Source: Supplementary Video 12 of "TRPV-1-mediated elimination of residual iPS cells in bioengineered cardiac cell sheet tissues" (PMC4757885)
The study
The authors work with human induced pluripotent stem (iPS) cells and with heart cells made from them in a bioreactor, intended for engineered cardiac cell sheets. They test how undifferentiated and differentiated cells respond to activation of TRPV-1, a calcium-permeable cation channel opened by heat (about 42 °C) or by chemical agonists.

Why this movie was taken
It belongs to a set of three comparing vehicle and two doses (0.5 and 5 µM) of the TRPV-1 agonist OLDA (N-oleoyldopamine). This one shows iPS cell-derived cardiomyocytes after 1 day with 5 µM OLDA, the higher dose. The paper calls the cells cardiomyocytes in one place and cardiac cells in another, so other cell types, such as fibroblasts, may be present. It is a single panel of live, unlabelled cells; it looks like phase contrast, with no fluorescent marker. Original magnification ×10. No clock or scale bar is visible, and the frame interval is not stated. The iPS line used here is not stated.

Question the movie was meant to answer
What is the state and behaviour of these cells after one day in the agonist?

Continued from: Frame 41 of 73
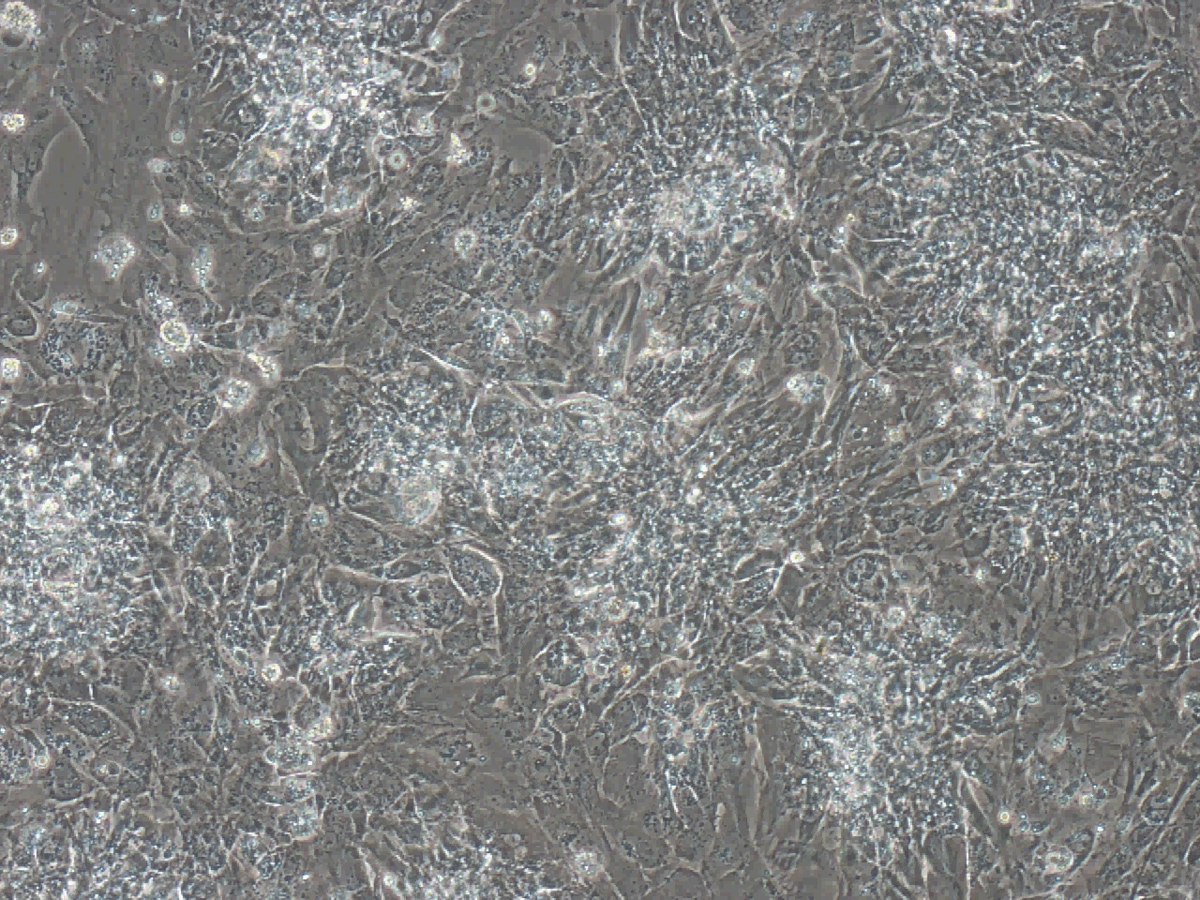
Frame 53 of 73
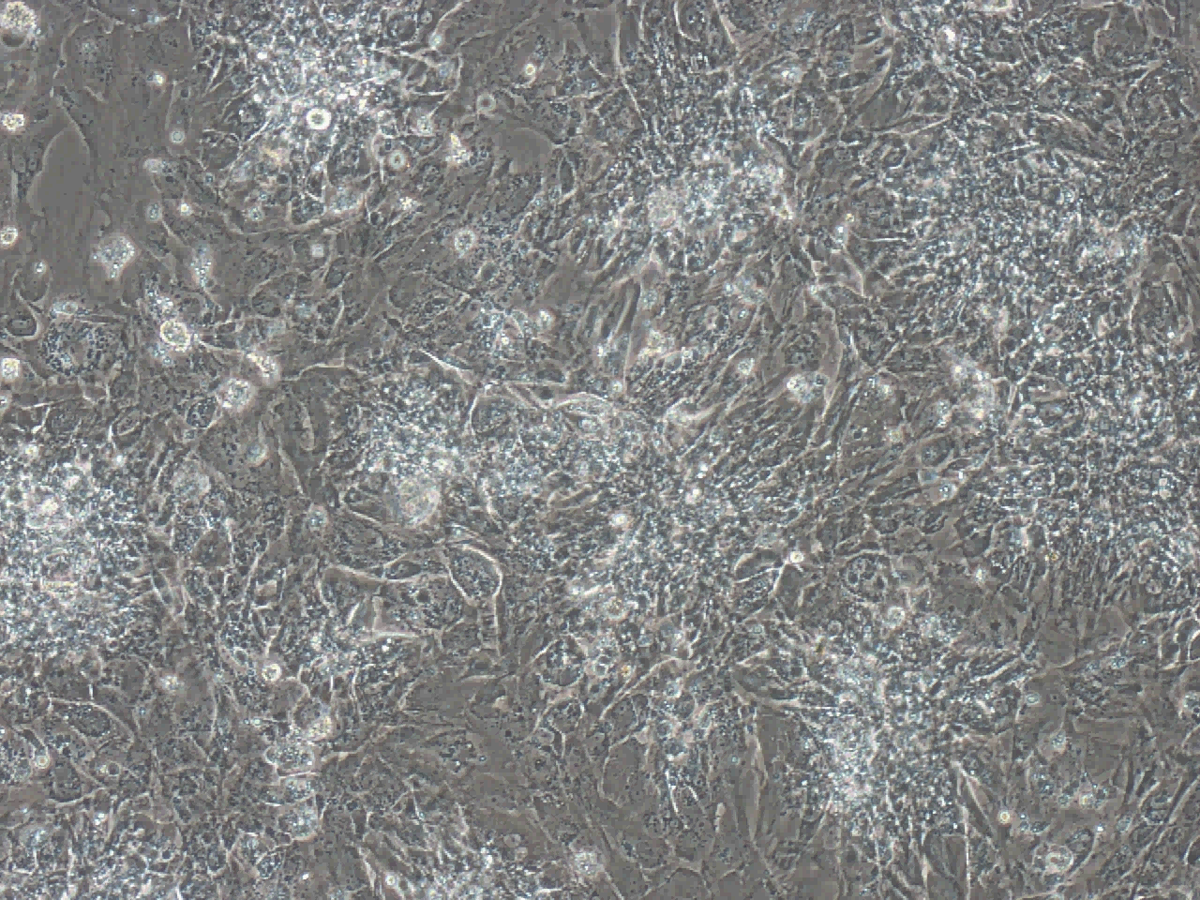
The heart cells are caught as another contraction begins. The mounds shorten at frames 44 to 45 and 49, rest at 51 to 52, and by frame 53 have reached about 60% of a full shortening. They pull inward together, so the apparent widening and fading around the broad granular area's margin belongs to a sheet-wide twitch and not to one isolated site. The dense cluster at the field's edge is again ahead, close to full shortening while the other mounds are still building.

That cluster also starts early at frames 43 and 48. A fixed order would suit excitation entering from the same side at each beat, with gap junctions carrying it on. In other human iPS-derived cardiomyocyte sheets, however, the order of contraction need not match the order of excitation (PMC7511828). The rounded cell beside the granular area is still creeping and blurred, with no sign of returning. The sheet is otherwise unchanged, with no new gaps or detachment, so contraction and release persist everywhere that cells are dense.

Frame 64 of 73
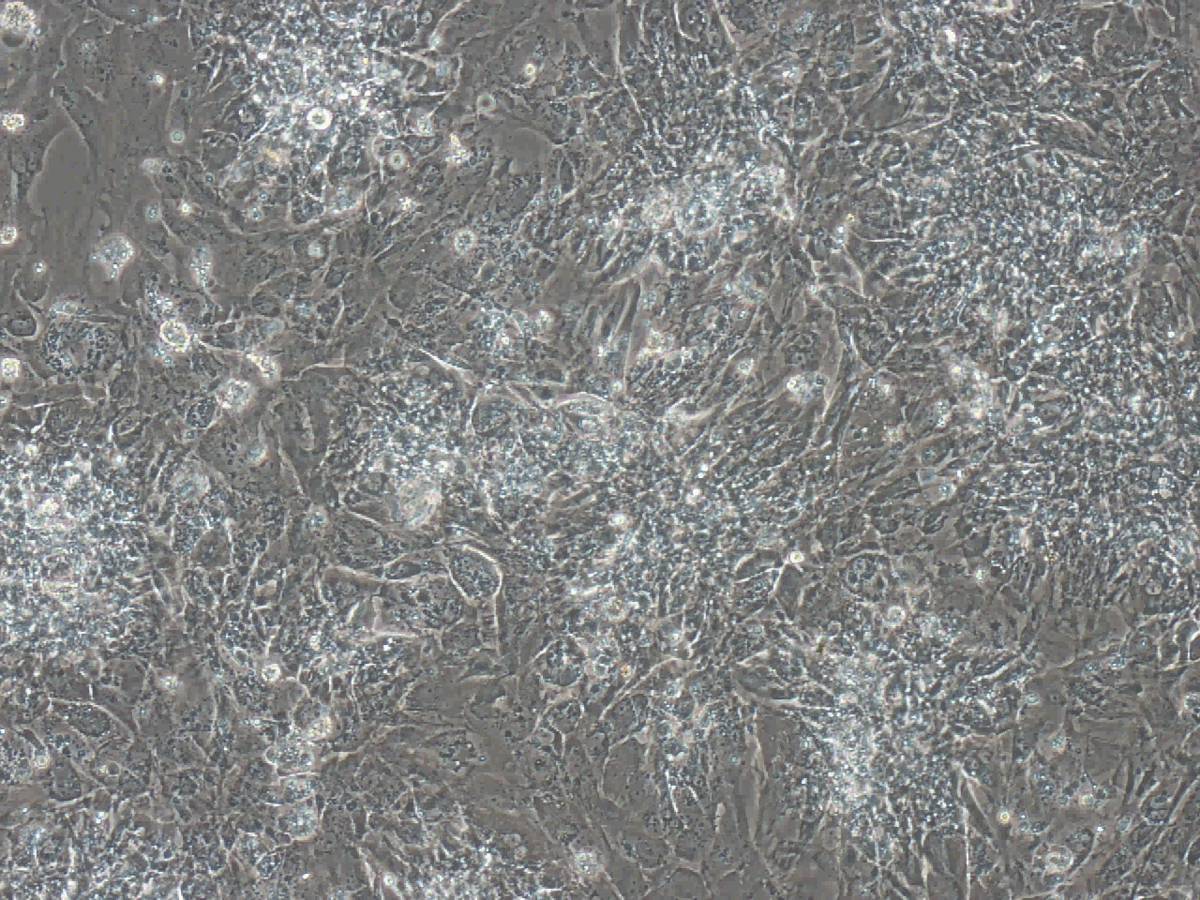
The heart cells still contract and relax as one sheet. The mounds shorten at frames 54, 58 to 59 and 63, and frame 64 shows them most of the way back to rest. The change around frame 63 is therefore a full contraction followed by its release. It involves all the mounds and draws in the spindle-shaped cells that border them, so some force is passed to neighbours, although the flat area and more distant cells stay still. The edge cluster again moves early, at frame 62, while the rest of the sheet is quiet.

Contractions reach the same extent as those before, so there is no sign of fatigue or of slowly rising resting tension over the record, as progressive calcium overload might cause. Excursions are small, but that reflects anchorage at least as much as weakness, so I would not call the beating weak. The rounded cell on the mound keeps sliding the same way. Mounds and flat cells remain attached, with no new gaps or clear rounding.

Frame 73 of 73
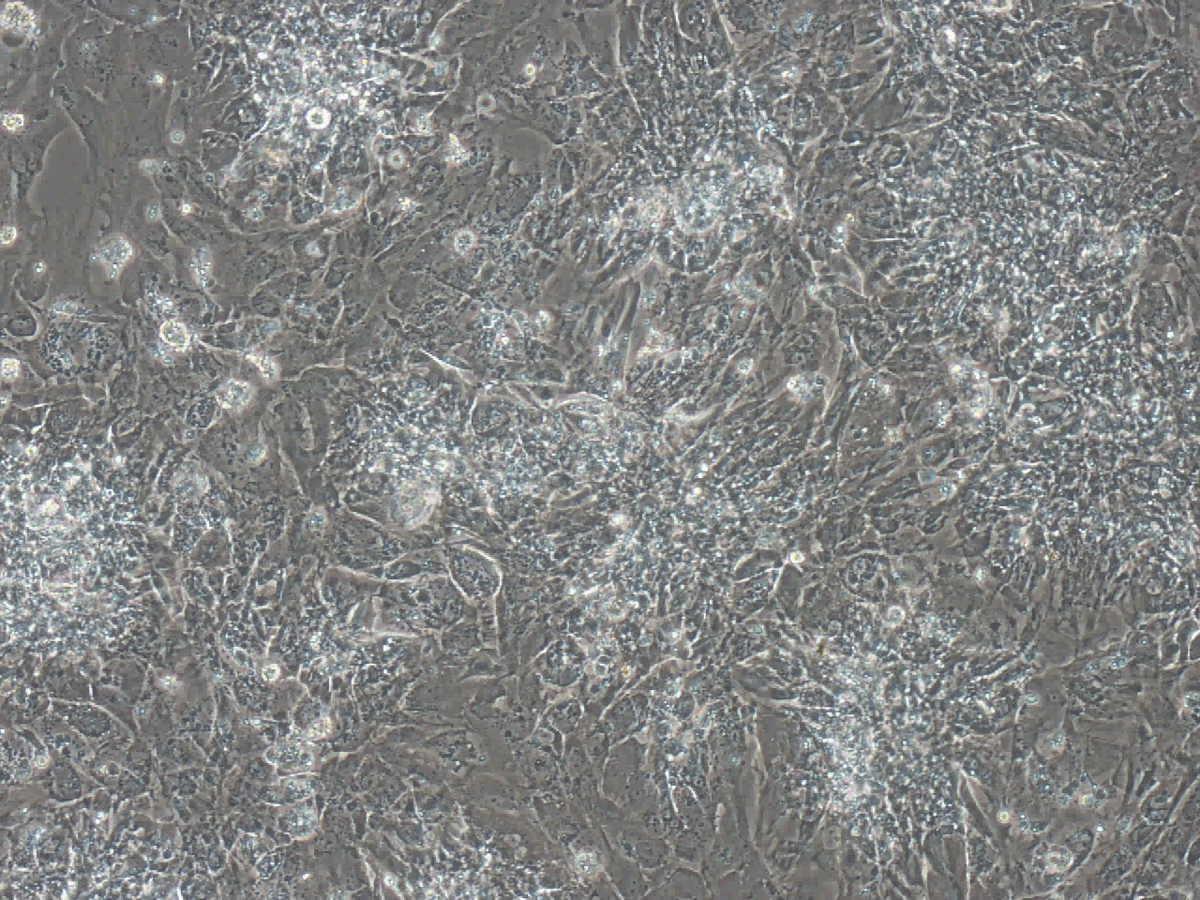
The heart cells are still beating at the end of the record. The mounds shorten together at frames 67 to 68 and again at 72, and the last frame catches them about halfway through relaxing. The edge cluster is the most relaxed, so the part that tends to contract first also lets go first. Over the whole record the beat comes about every 4.7 frames, with sixteen contractions of similar extent and no missed beat.

Each twitch occupies about three frames with one or two frames of rest. As twitches in iPS-derived cardiomyocytes generally last several hundred milliseconds, the frame interval is probably one to a few tenths of a second. That is too coarse to follow a spreading wave through most of the sheet. The rounded cell on the central mound only moves with the beat and does not travel, unlike the loose one beside the broad granular area.

No new detachment, gaps or rounding appears. After a day in 5 µM OLDA the sheet survives with regular, coordinated contraction and full relaxation, so it is not in contracture.

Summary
These iPS-derived heart cells survive a day in 5 µM OLDA as an attached sheet that beats regularly and together. In cardiomyocytes generally, each action potential admits calcium, myofibrils shorten, and calcium removal relaxes them; gap junctions pass excitation between neighbours. Functional TRPV-1 would add calcium entry.

Sixteen contractions occur over the 73 frames, about 4.7 frames apart, peaking near frames 2, 7, 11, 16, 21, 25, 30 and so on to 63, 68 and 72. In each, every dense mound pulls toward its own middle, typically by about a twentieth of a rounded cell's diameter, and then returns fully. The flat, sparse area and distant spindle-shaped cells stay still; spindle-shaped cells bordering a mound are drawn along. Extent and spacing hardly change throughout.

The rounded cell on the mound beside the granular area is separate: it slides steadily one way, by about one diameter between frames 1 and 73, and is only jogged by the beat. It is probably a loose cell, so its position and blurring do not report contraction.

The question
The movie answers this well for survival and behaviour. After one day in the agonist the sheet is alive-looking, attached and structurally stable, without new gaps or mass rounding, and it contracts and relaxes rhythmically as a unit. Complete release after each beat argues against contracture from calcium overload.

The companion fields also beat: the vehicle field every 18 frames, with inward pulls of roughly similar size, and the 0.5 µM field about every 3 frames. If all three were recorded at the same frame interval, both treated fields beat several times faster than vehicle. The order does not follow dose, each condition is a single field, and temperature and starting rate are not given, so this does not establish an OLDA effect on rate. The movie cannot give beats per minute without the frame interval, measure force, or identify cell types.

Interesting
A dense cluster at one edge of the field usually contracts and relaxes a fraction of a frame before the rest, clearly so at frames 15, 43, 48 and 62. Excitation may enter from that side. In other human iPS-derived cardiomyocyte sheets the order of contraction can differ from that of excitation (PMC7511828), so local differences in calcium handling could also explain it. Confidence is high in the order, low in its cause. Fast voltage or calcium imaging would separate these.

The rhythm is steady, with intervals of about 4.5 to 4.9 frames and no missed beat. In mouse embryonic stem cell-derived cardiomyocytes, the TRPV-1 agonist capsaicin raised calcium in about half the cells (PMC4514823), and in a rat cardiac cell line it lowered viability (PMC4227220). Any entry here may be weak, desensitised or buffered, or may even speed pacemaking; these are guesses. Calcium recording before and after OLDA, with a TRPV-1 antagonist, would test them.

Several other rounded cells, including some near the sparse area, also drift slightly in the same direction as the loose cell while the sheet stays put. Medium flow over loosely attached, perhaps dying, cells is likely; crawling is less so. Confidence is moderate. A viability dye, gentle washing and tracking with beating blocked would help.

